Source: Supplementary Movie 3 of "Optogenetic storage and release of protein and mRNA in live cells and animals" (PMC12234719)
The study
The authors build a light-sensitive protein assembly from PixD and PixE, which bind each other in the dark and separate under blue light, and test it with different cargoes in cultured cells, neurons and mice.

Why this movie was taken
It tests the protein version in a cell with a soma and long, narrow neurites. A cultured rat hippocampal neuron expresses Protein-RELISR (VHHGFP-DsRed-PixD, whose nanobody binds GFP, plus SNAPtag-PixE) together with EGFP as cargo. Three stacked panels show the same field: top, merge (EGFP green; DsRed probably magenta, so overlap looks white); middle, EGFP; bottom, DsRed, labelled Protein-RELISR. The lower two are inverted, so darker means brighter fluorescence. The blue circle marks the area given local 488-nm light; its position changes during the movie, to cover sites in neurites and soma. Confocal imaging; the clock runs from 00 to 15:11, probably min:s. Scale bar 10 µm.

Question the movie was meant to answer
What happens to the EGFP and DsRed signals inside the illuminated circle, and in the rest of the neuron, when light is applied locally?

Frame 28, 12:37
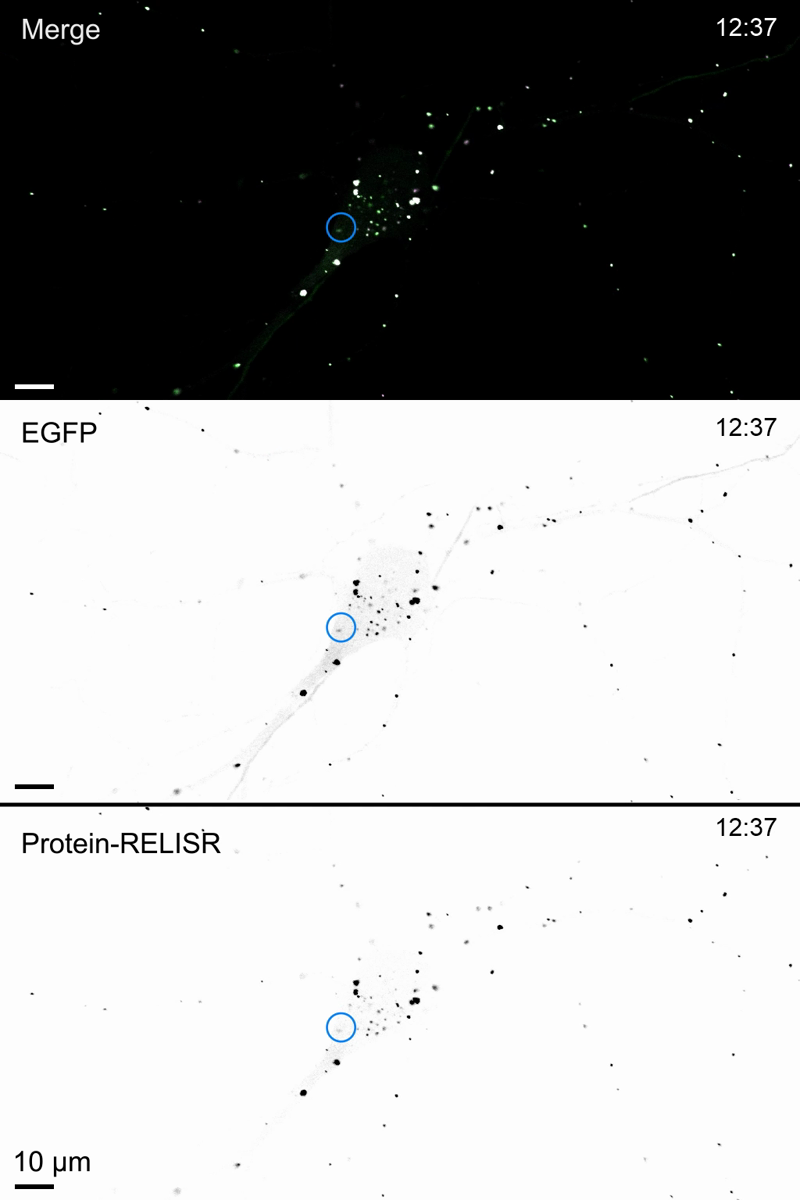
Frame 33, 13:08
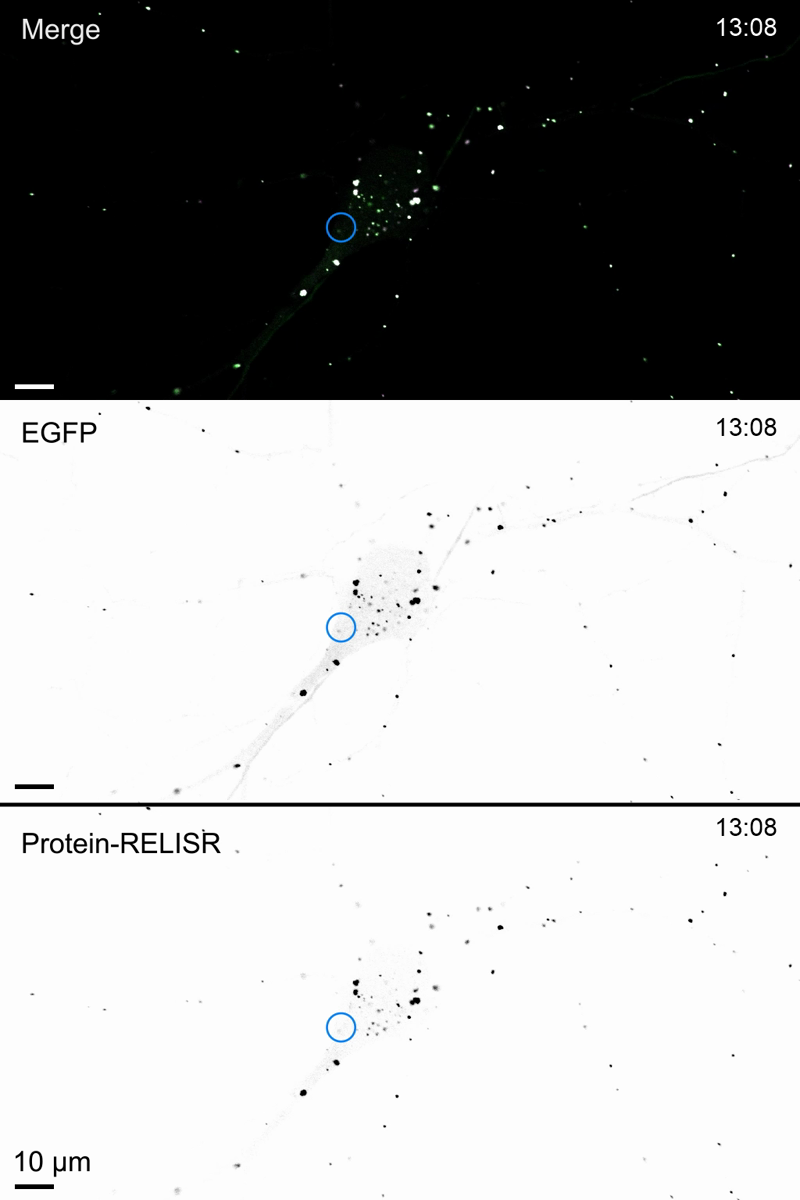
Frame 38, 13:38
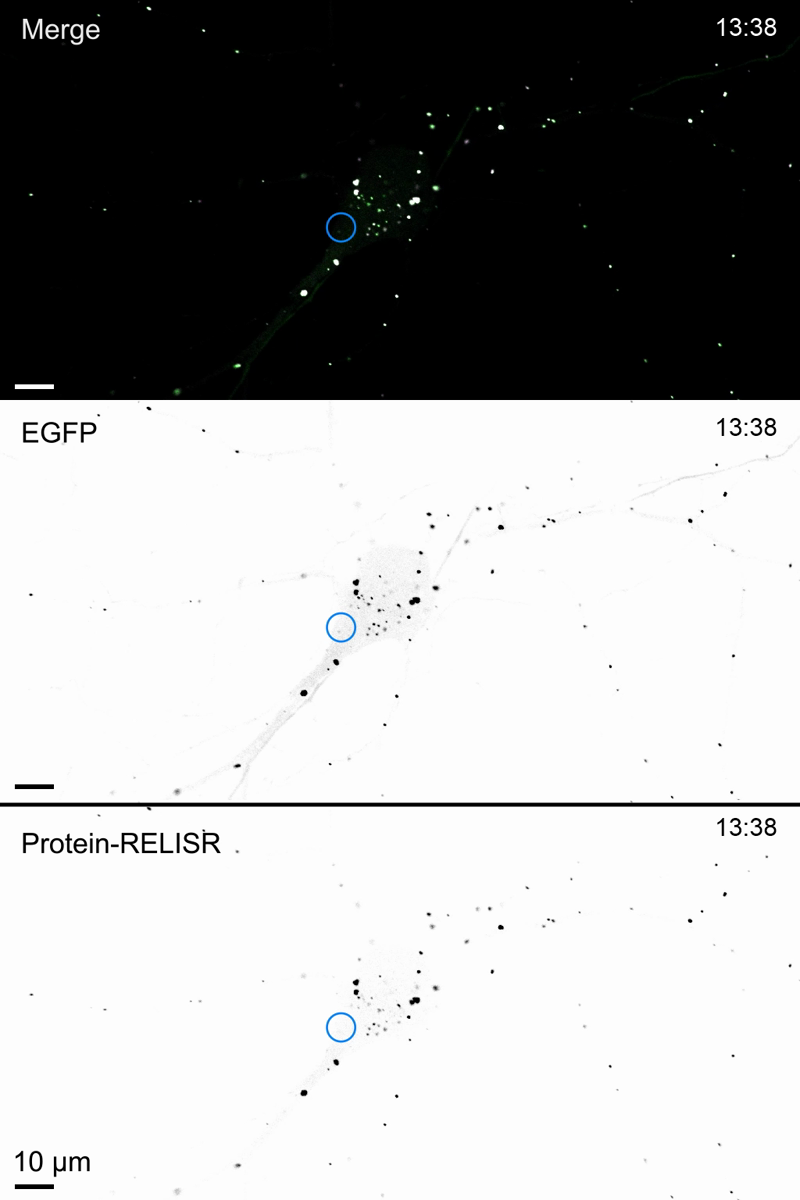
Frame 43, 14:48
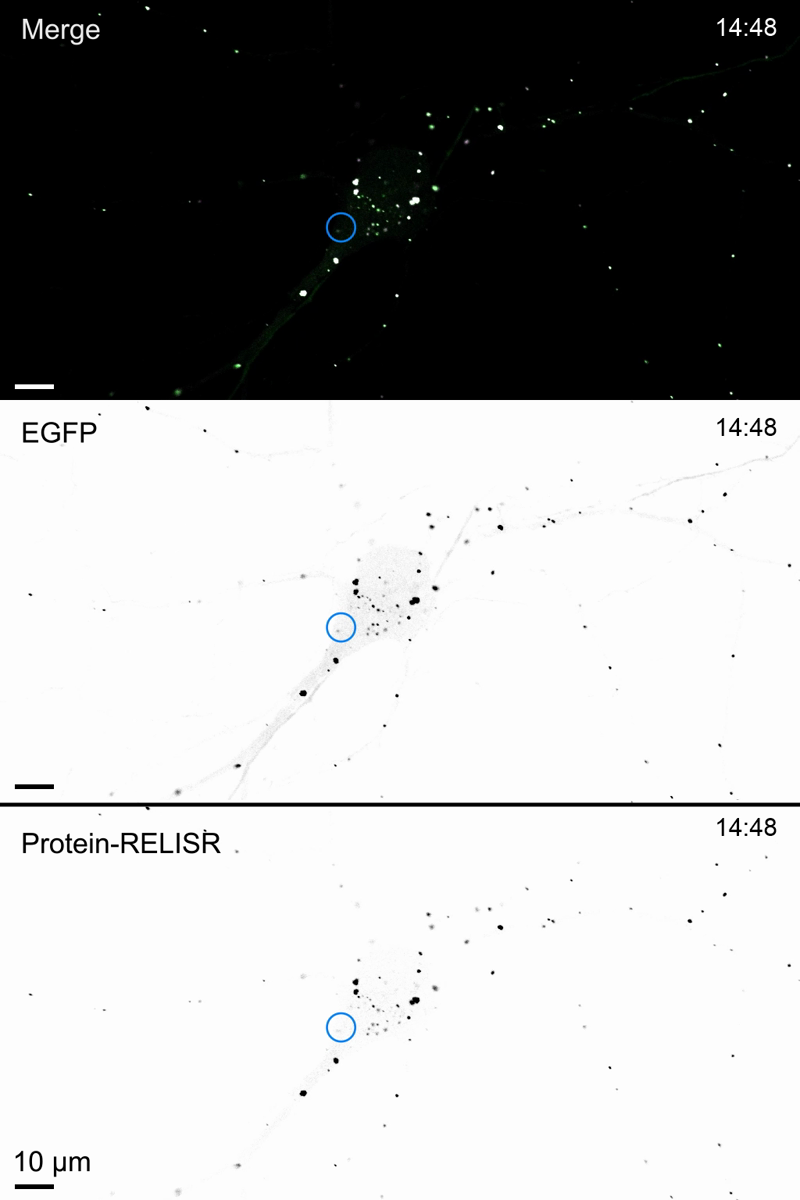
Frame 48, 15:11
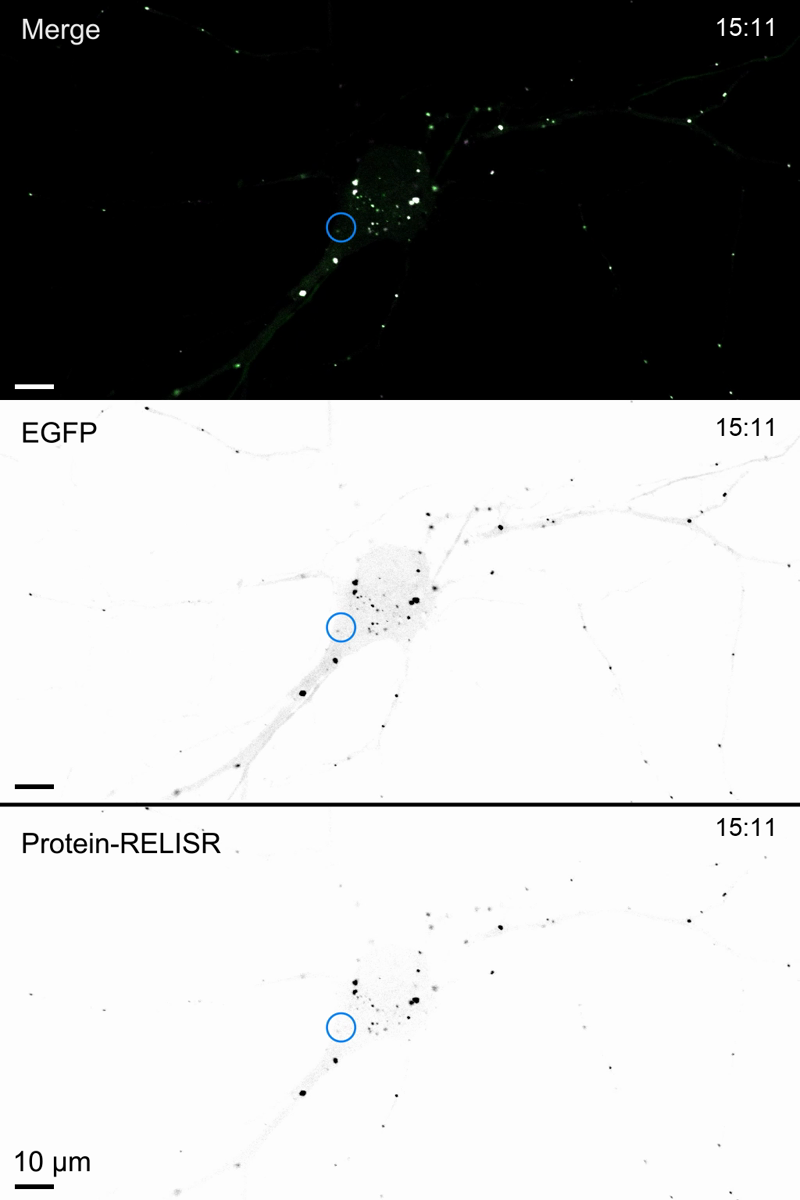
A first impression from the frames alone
Late, cell-wide rise in dilute EGFP and DsRed while small puncta weaken and the largest persist. Seen: within 23 s, dilute EGFP becomes visible along distant branches that were almost blank at 14:48. Faint DsRed appears there too. Small neurite puncta fade, more in DsRed than in EGFP, and the largest unlit condensates barely change. Established: diffusion from the soma into distant thin branches is usually too slow for this. Inference: small condensates may be partly dissolving in place, because accumulated imaging light or whole-field light activates some PixD. Small assemblies could respond first because they have more surface per volume or are less cross-linked. If so, condensate size sets a graded light threshold. A focus shift is a serious rival: a broad, fuzzy neurite segment near the soma appears only now, and many puncta look broader.

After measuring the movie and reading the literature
Whole neuron partly releases its stored protein late
In the last step of this one movie, many protein droplets across one neuron, including far from the marked light circle, lose signal while protein fills its branches, probably because more than the circle was lit; the movie does not show that small droplets are more light-sensitive than large ones.

The deciding tests could not be run: illumination log, z-stack, raw data and a second neuron are absent. What follows is one neuron and one step between two images, since the frames between are repeats.

The neuron stores EGFP in light-dissociable PixD/PixE condensates. Between 14:48 and 15:11, with the circle still drawn at the soma edge, dilute EGFP nearly doubles in the right thick neurite and DsRed there rises about fivefold above the display floor, with smaller rises in soma, dendrite and most thin branches. Across 63 puncta the median falls to 0.77 in EGFP and 0.74 in DsRed; six other intervals give about 1.0. Not every punctum falls: 54% and 65% drop below 0.8, and a few soma puncta rise. All seven of the largest fall, so 'barely change' is not upheld.

Focus is the serious rival. Of four processes picked as EGFP-only, two are steady, one of them bright and constant in width, but two rise; both lie against the expressing cell by eye, an untested excuse. Soma puncta stay sharp, and the broad segment said to be new is already there at 14:48. Loss also varies with image height, a figure inflated by caption letters in that measurement. Some tilt may contribute.

Spread from the circle is unlikely: nine puncta about 90-130 um away fall too, too far for 23 s of diffusion. Other movies help only partly. In Movie 1, clusters shrink and cytosol rises at light onset, though shrinkage had begun before. In Movie 2, three of five unlit puncta hold, one falls 19% and one vanishes.

I favour dissolution in place (80%), with light beyond the circle as the probable but untested cause (65%).

The size threshold is not supported. Small and neurite puncta show some excess DsRed loss, and large clusters outlast small ones by eye in Movies 1 and 4. But bright puncta are clipped; unclipped puncta show no significant trend, and a uniform loss with the same clipping accounts for the DsRed pattern. That model misfits the smallest EGFP puncta, which lose less than predicted, the reverse of a threshold.

Fig. 3 shows only local sessions. The paper already reports whole-cell and dose-graded dissolution in HeLa cells; Supplementary Figs 6 and 9 were read only as legends. What remains is a caution: the last image should not be read as an effect of the drawn circle alone.

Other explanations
(1) Focus shift or tilt as the main cause: about 10%; as a contributor, likely enough that it cannot be excluded. For: loss varies with height (rho 0.36 p=0.002 DsRed; 0.31 p=0.01 EGFP; inflated by the caption letters), sigma +0.13 px, 2 of 4 control processes rose. Against: 2 of 4 steady, soma puncta sharp, broad segment already present and not wider in EGFP. The two that rose touch or run beside the expressing cell by eye; this excuse is untested.
(2) Gain or exposure: <3%. Puncta fall while dilute signal rises; one bright neurite is steady.
(3) Diffusion from the circle: about 5%. Distant puncta fall within 23 s. A real earlier local release exists: thick dendrite EGFP 8.6->11.4 at 12:37.
(4) Cumulative imaging light: about 10%. Against: six other intervals show no median puncta loss. For: soma EGFP crept 7.4->9.0 from 12:08 to 14:48.
(5) Size-graded sensitivity: about 15-20%. For: smallest quartile DsRed 0.57 vs largest 0.80; DsRed vs 14:48 size rho 0.27 p=0.03; non-soma rho 0.33 p=0.04 EGFP and 0.40 p=0.01 DsRed; non-soma DsRed still 0.36 p=0.025 with the averaged size; large clusters outlast small by eye in Movies 1 and 4. Against: independent 13:38 size, all puncta, p=0.41 and 0.07; unclipped puncta rho -0.29 p=0.16 (n=25 EGFP), -0.005 p=0.98 (n=38 DsRed); uniform loss plus clipping leaves no DsRed size trend, all puncta or non-soma. The uniform model is itself imperfect: in EGFP the smallest quartile lost less than predicted (0.83 vs 0.73), with a residual trend at sigma 0.9 (rho -0.34 p=0.006), opposite to the threshold idea. It treats each punctum as one Gaussian.

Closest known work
PMC12234719 (source; opened; the only paper opened): whole-cell and dose-graded partial dissolution with the same light switch in HeLa cells, and local release in neurons. What is left as new: one unannotated neuron-wide partial release in the movie. From abstracts only: PMC7985322 (DisCo, chemical condensate disruption), PMC13133789 (OptoChaperone, blue light dissolves condensates), PMC10244638 (unintended cross-activation of light tools, opsins). Earlier PixELL work (PixD/PixE droplets dissolved by light) is from memory; searches did not return it, so it is a lead only.

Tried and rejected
Gain and drift. Focus as sole cause: disfavoured, not excluded. Diffusion from the circle. Cumulative imaging light: disfavoured. Size-graded sensitivity: not supported, not excluded. Matching the last image to Fig. 3g '80 s': not settled, the zoom cut off that panel. DsRed falling more than EGFP: present in the display, but unequal clipping and unknown black levels prevent a molecular reading. A check 'right_upper_fork' mixes processes. A check distance and height statistics include caption letters and were not rerun.

